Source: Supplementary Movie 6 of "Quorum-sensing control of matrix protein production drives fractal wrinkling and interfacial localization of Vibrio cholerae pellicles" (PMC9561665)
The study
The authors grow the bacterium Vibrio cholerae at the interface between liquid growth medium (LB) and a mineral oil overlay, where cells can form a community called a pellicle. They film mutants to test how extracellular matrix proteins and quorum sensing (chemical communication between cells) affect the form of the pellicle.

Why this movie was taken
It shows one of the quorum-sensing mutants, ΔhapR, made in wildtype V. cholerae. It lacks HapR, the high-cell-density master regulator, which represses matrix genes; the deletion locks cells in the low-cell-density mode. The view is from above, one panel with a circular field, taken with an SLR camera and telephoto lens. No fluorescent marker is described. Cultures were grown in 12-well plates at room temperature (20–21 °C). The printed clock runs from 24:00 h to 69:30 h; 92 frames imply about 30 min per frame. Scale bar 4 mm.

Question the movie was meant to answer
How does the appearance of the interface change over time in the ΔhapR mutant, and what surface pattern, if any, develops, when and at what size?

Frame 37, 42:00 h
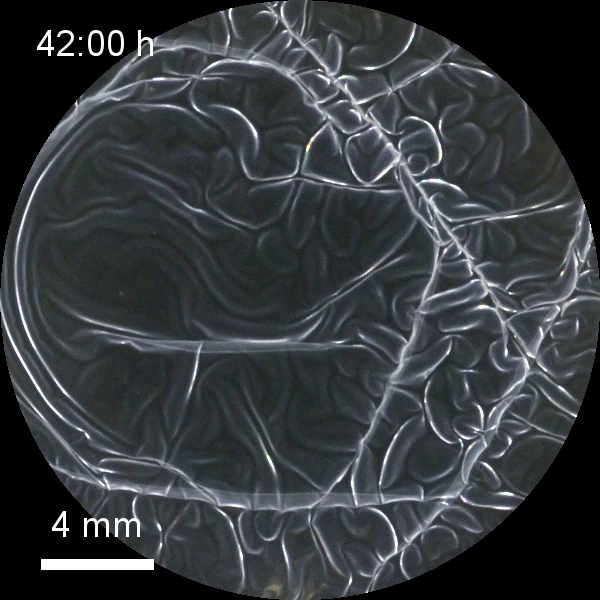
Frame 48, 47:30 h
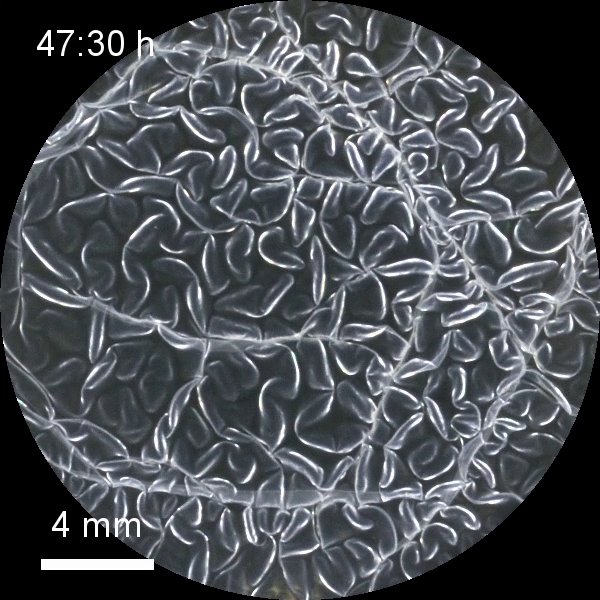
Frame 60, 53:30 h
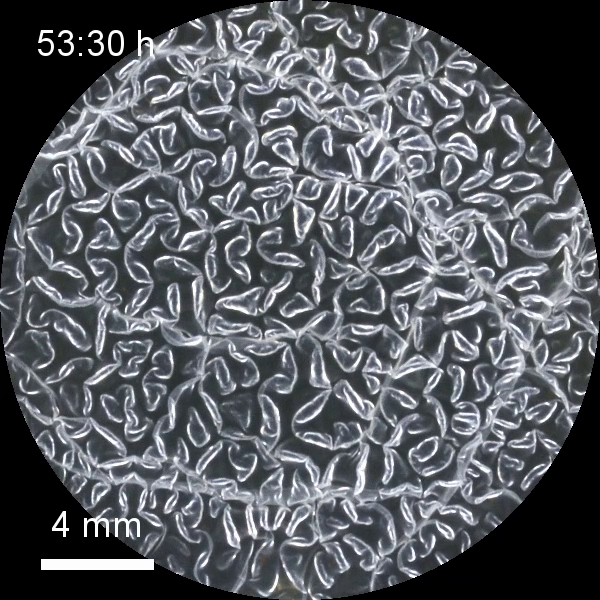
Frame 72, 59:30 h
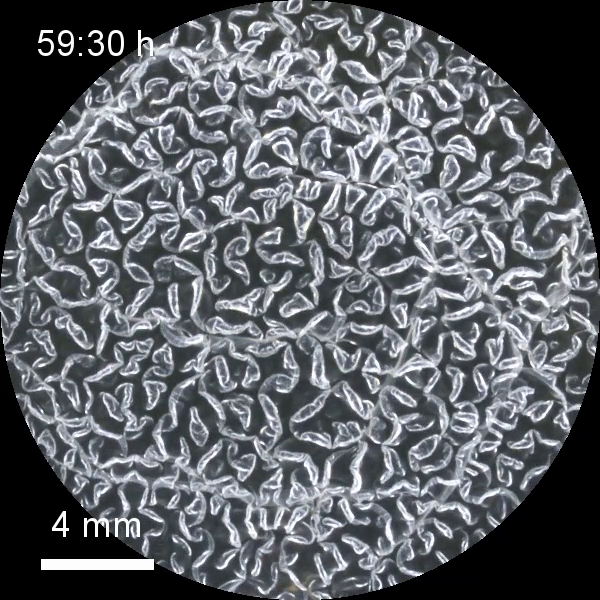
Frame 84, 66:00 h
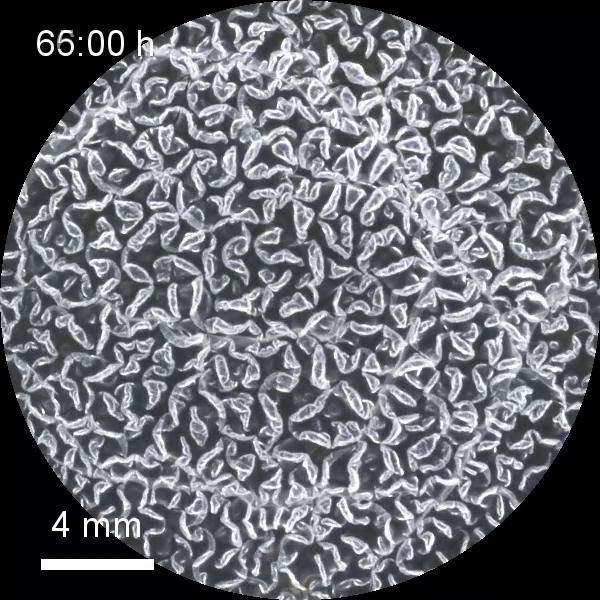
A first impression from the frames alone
Lobes narrow and steepen in place while the film between them flattens. Seen: at 43:30–47:30 h many buckles are broad, soft, leaf-shaped swellings with haze between them. By 53:30–59:00 h the same lobes, followed in place, are narrower with sharp paired rims, and the gaps look darker and flatter. Their length changes little. A sheet that only gained area above a fixed base should make lobes taller or more crumpled, not narrower at the base. Inference: each broad buckle may localise into a pinched fold, a two-dimensional version of the earlier wrinkle-to-fold step. Adhesion could zip the base shut from its edges, or film could be drawn in from the gaps. This qualifies the notes' idea of pinned bases: lobe positions are fixed, but base outlines are not.

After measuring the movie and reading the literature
Pellicle lobes close inward as they mature
In one filmed floating film of cholera bacteria, most of the leaf-shaped buckles that could be followed (45 of 52) drew their two edges together, losing about a quarter of their visible width while staying in place; the cause is untested.

Two limits come first. Nothing here measures height, so steep walls and the hidden base of each lobe are inferred. And the claim that the film between lobes flattens failed as a general statement.

The pellicle is a growing sheet of cells and matrix between medium and oil. As it gains area it buckles into wrinkles and then into short, leaf-shaped lobes. The reader saw these lobes narrow in place.

That part holds for the visible outlines. Both edges of automatically chosen lobes were tracked; between frames 52 and 56, 78 of 133 lobes closed by more than half a pixel and 2 opened. Of 52 lobes followed from frame 46 to 66, 45 shrank by more than 5% and 2 grew, from 0.56 to 0.40 mm at the median. A further 114 could not be followed throughout. Choosing lobes early or late gave the same direction. Closing ends near frame 72, and later the outlines creep outward. Length was steady from frame 54 in 20 lobes but had fallen by 8% from frame 46. A separate outline segmentation kept four lobes and showed no clear change.

For the gaps, places that end as gaps had cleared, but places flat at 47:30 h often filled with new buckles; flat area fell from 0.29 to 0.22. The surface reorganises rather than smooths.

A fixed base with steeper walls could mislead through reflection. In a toy model it leaves outer edges in place or moves the outermost ones outward; a glint can fool the tracker only by splitting each rim. The kymographs displayed show mostly two converging lines. I did not run the outermost-edge test on real lobes.

Across strains, Movie S8, also fractal-wrinkling, contracts as much (43 of 53). The two non-fractal strains lose only 2-11% at the median, though many of their lobes shrink too. Two against two movies, unmatched in stage and starting width, cannot show that matrix level is the cause. In Movie S4, with RbmA induced, the few trackable lobes gave no consistent sign.

The paper does not measure lobe width in the passages read, but Fig. 4d-f shows narrower lobes and open gaps after late RbmA induction, and its text notes those gaps. The earlier pellicle paper separates this system from wrinkle-to-fold coalescence. What remains is a measured contraction of single lobes, probably ridge localisation; zipping, inflow of film, crowding and bending are not separated.

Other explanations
1. Fixed base, steeper walls, altered reflection. In a toy profile monotonic brightness laws leave rim spacing unchanged and the outer width constant or slightly larger; a specular law can fool the tracker (inner pair 9->3 px, tracked outer 14->6 px) but then the outermost edge moves outward. The 60 kymographs looked at mostly show two converging lines and no new outer pair. Not run on the real lobes as a separate measurement. About 0.1.
2. Selection or tracking loss. Early, middle and late choice agree and the same code gives weak effects in S7 and S5, but only 52 of 166 lobes were followed throughout. About 0.05 as the whole cause.
Drivers of a real contraction, which this movie cannot separate: 
3. Adhesive zipping: fits closure to a plateau; wall contact not resolved. About 0.25.
4. Film drawn in from the gaps: no film flow measured; S4 carries natural markers but was not trackable. About 0.2.
5. Growth plus bending localisation without adhesion. About 0.35.
6. Squeezing by new lobes arising in the gaps, which do appear. About 0.2.

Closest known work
Nearest: PMC9561665 (source, opened). Same: Fig. 4d-f shows lobes narrower and gaps open after RbmA induction, and the text notes the gaps. Differs: contraction of individual lobes is not measured or named. PMC8157956 (Qin et al. 2021, opened): stage scheme, amplitude over time, ridge radius about 730 um, falling wavelength cascade; sets the pellicle apart from wrinkle-to-fold coalescence, with local wrinkle-to-fold only at domain boundaries. Differs: here single ridges contract without merging; no ridge width over time in passages read. Left as new: the per-lobe measurement and its unequal size in two against two strains. Seen as abstract openings only: PMC6453567, PMC8904586. Ridge localisation in passive films is background knowledge, not tested by a paper opened here.

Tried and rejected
Thresholded bright area rises over time (k=0.3: 0.456->0.609, f44-72), opposite in sign to a field-wide shrinkage; it adds new lobes and depends on local contrast, so it does not test single lobes. Outline segmentation kept 4 lobes, no clear narrowing. Raw gap brightness: whole-field grey rises. Movie S4: 4 and 6 lobes, ratios 0.86 and 1.06. Movie S8 also has one late set with no median narrowing (8.5->9.0 px, f50-56, although 11 narrow v 4 widen). First tracker failed on a library error and was rewritten. Clock digits look blended in frames 76 and 86, after the interval used.

